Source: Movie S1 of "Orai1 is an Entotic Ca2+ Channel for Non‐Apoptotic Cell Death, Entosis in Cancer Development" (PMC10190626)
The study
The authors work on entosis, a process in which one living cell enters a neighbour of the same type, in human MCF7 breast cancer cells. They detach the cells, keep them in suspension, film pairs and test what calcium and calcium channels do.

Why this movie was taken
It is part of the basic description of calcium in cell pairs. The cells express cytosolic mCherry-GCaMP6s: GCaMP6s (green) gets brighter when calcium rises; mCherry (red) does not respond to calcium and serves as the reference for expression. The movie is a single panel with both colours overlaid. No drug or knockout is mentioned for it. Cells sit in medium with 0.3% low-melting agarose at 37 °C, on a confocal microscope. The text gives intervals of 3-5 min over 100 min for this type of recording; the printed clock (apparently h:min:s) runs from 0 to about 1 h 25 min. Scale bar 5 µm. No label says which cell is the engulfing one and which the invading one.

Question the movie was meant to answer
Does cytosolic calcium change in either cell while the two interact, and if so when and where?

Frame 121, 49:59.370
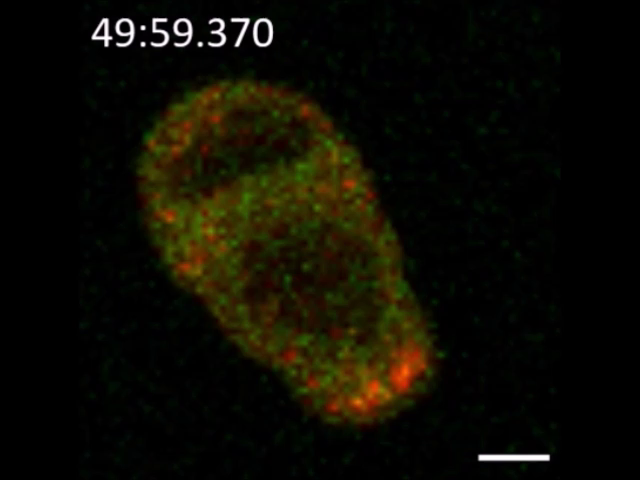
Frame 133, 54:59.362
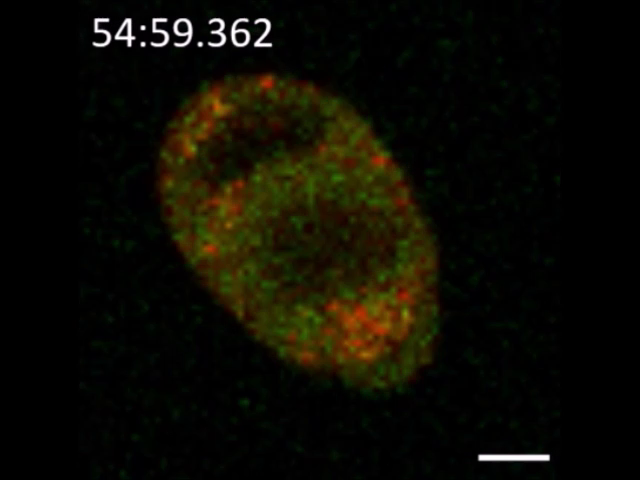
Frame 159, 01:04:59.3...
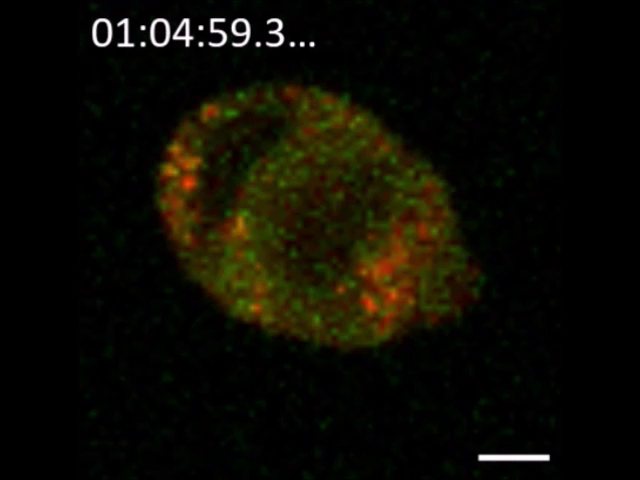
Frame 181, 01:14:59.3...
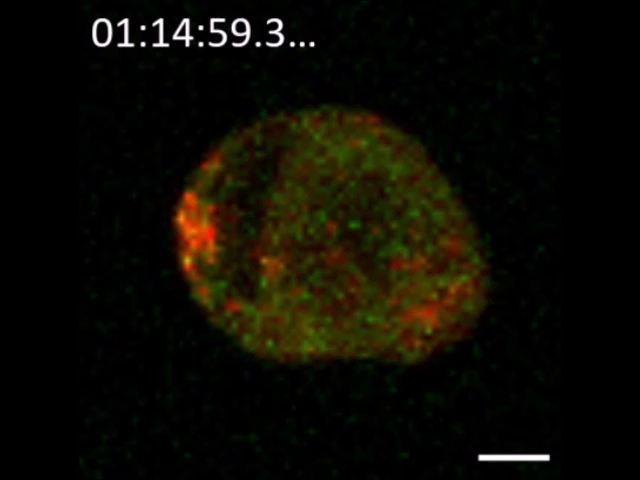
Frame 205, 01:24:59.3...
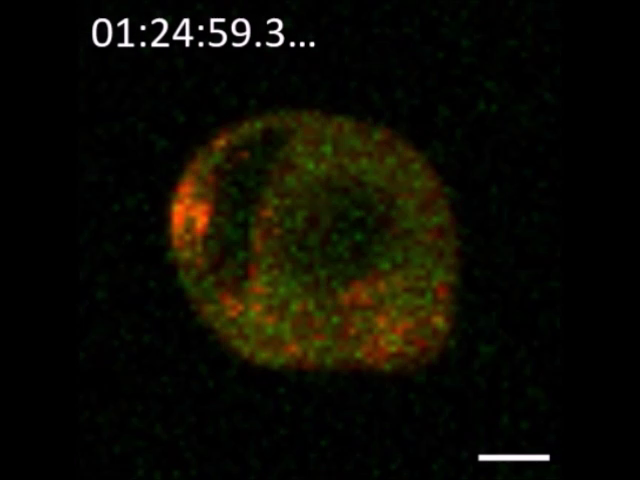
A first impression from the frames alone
Host and invader poles start opposite each other, then progressively lose that alignment. At about 60 min the host's outer organelle cluster and the invader's rear cluster lie almost opposite each other across the pair. In every later sample the angle drifts the same way. By eye the deviation from opposite is under 10° at 60 min, about 20-25° at 65-70 min, about 35-45° at 75-80 min and about 70° at 85 min. Rotation of the pair as a unit cannot change this angle. The invader may be turning inside its host, the host nucleus and organelles may be sliding around it, or the invader's organelles may be moving on their own. The drift accompanies the slowing of inward movement, so the pair may be converting linear invasion into relative rotation as the rear is taken in. A tilt out of the imaging plane remains possible.

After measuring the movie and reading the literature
Inner and outer cell landmarks drift out of line
In one filmed pair of cancer cells, bright organelle patches that lay on opposite sides drifted about 30 degrees out of line as one cell finished entering the other, but a single optical slice cannot show that the inner cell turned, and moving or dispersing organelles explain it at least as well.

What would prove turning of the inner cell, namely volume imaging, separate colours, surface marks and more pairs, is not available. What follows is one pair in one optical slice.

In entosis one cell pushes into a neighbour. The first reader noticed that, late in this movie, an organelle-rich patch at the host's outer pole and another at the invader's rear stop lying opposite each other, and asked whether the pair turns as entry ends.

The drift is there in 1 of 1 pair, over six images five minutes apart. About the pair's centroid the patches depart from opposite by 7-9 degrees at 60 min, 18-20 at 65, 21-27 at 70, 24-32 at 75, 30-36 at 80 and 34-36 at 85. It levels off at half the reported 70 degrees. About the invader's nucleus the departure is larger, 46-59 degrees against the host nucleus and about 60-70 against the host patch. With the host nucleus as landmark and the centroid as vertex, alignment holds within about 14 degrees until 80 min. Misalignment was already 11-37 degrees at 50 min, so the series starts near a minimum. The size of the drift therefore depends on the chosen landmark and centre.

What moves? The host patch shifts relative to its own nucleus. The invader patch fades and spreads, its contrast falling from 3.07 to 2.26-2.66. The invader nucleus is poorly defined at 75 min and then clear again, which suggests some change of plane. The corner on the invader's exposed side does not turn steadily. These facts favour organelles rearranging in two rounding cells. Against that reading, the invader's nucleus-to-patch direction swings by about 35 degrees, and the alignment angle leaves its earlier range of -10 to +17, as turning would produce.

The other movies do not repeat it: 0 of 5. In S6, the only other one at this stage, a rear Orai1 cap stays within 22 degrees of the axis for about 13 min, its last two samples being the most off axis. In S2, before enclosure, the invader's patch moves towards the axis, the reverse direction, which shows that patches can shift.

The paper does not describe the drift; Figure 1D shows this pair and stops about where it begins, and text and supplement deal with calcium, Orai1 and contractility. The nearest opened work reports rear actin polarity. Searches found no inner-cell turning.

My judgement: organelle repositioning and dispersal about 60%, turning about 20%, tilt or focus about 15%, measurement effect about 5%. That invasion is converted into rotation is untested and unsupported here.

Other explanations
In-plane turning of the invader inside the host (about 20%). For: about 35 deg clockwise swing of its nucleus-to-patch direction, beyond the baseline of the alignment angle. Against: no steady corner rotation, fading patch, no surface mark; the cap in S6 holds its angle to within about 20 deg (1 pair, other marker).

Tilt or focal shift (about 15%). For: one optical plane; invader nucleus contrast lost at 75 min and recovered by 85. Against: area constant at 65.6-67.7 thousand px; host nucleus remains clearly outlined.

Measurement effect of vertex and landmark, and start at a minimum (about 5% as whole cause). For: about 65, 35 or 20 deg at 85 min according to choice; 11-37 deg already at 50 min. Against: the trend holds at all five thresholds.

Rotation of the pair as a unit cannot produce it; the pair's long axis did turn from 127 to 151 deg between 55 and 60 min.

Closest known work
PMC4091095 (nearest, opened by keyword): uropod-like actin cup and LPAR2 at the invader's rear; same rear polarity, no mention of rotation or loss of axis found. What is left as new here is only a measured drift of two patches in one pair. PMC10190626 (source, opened): Orai1 moves to the invader's distal region; no angles over time. PMC10787830 (opened): entosis time-lapse at 2 h intervals with the host nucleus deformed; no turning in the passages read. PMC9102690 (review, opened): polarised RhoA and actin at the rear; no rotation in the passages read. Abstract openings only: PMC7822940 (entotic vacuole pH), PMC7290758 and PMC5021942 (Golgi or centrosome positioning in motile cells, the general kind of event favoured here). Searches on entosis and on inner-cell turning gave no report of an inner cell turning in an entotic host; titles and abstracts only.

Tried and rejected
70 deg at 85 min about the pair centroid: not reproduced (34-36); recovered only with the invader nucleus as vertex. The first tracking run stopped at 85 min on an empty threshold and was repeated. Elongation of the invader nucleus as orientation mark: too sensitive to threshold (1.2-2.4). Outer corner as a rear mark: no steady trend. S6 before frame 218: no distinct cap, and the fitted angles (including one apparent fit at frame 173) are not used. S2 nuclear position is noisy; only the overall trend is used. Boxes around the patches and nuclear seeds were placed by eye.

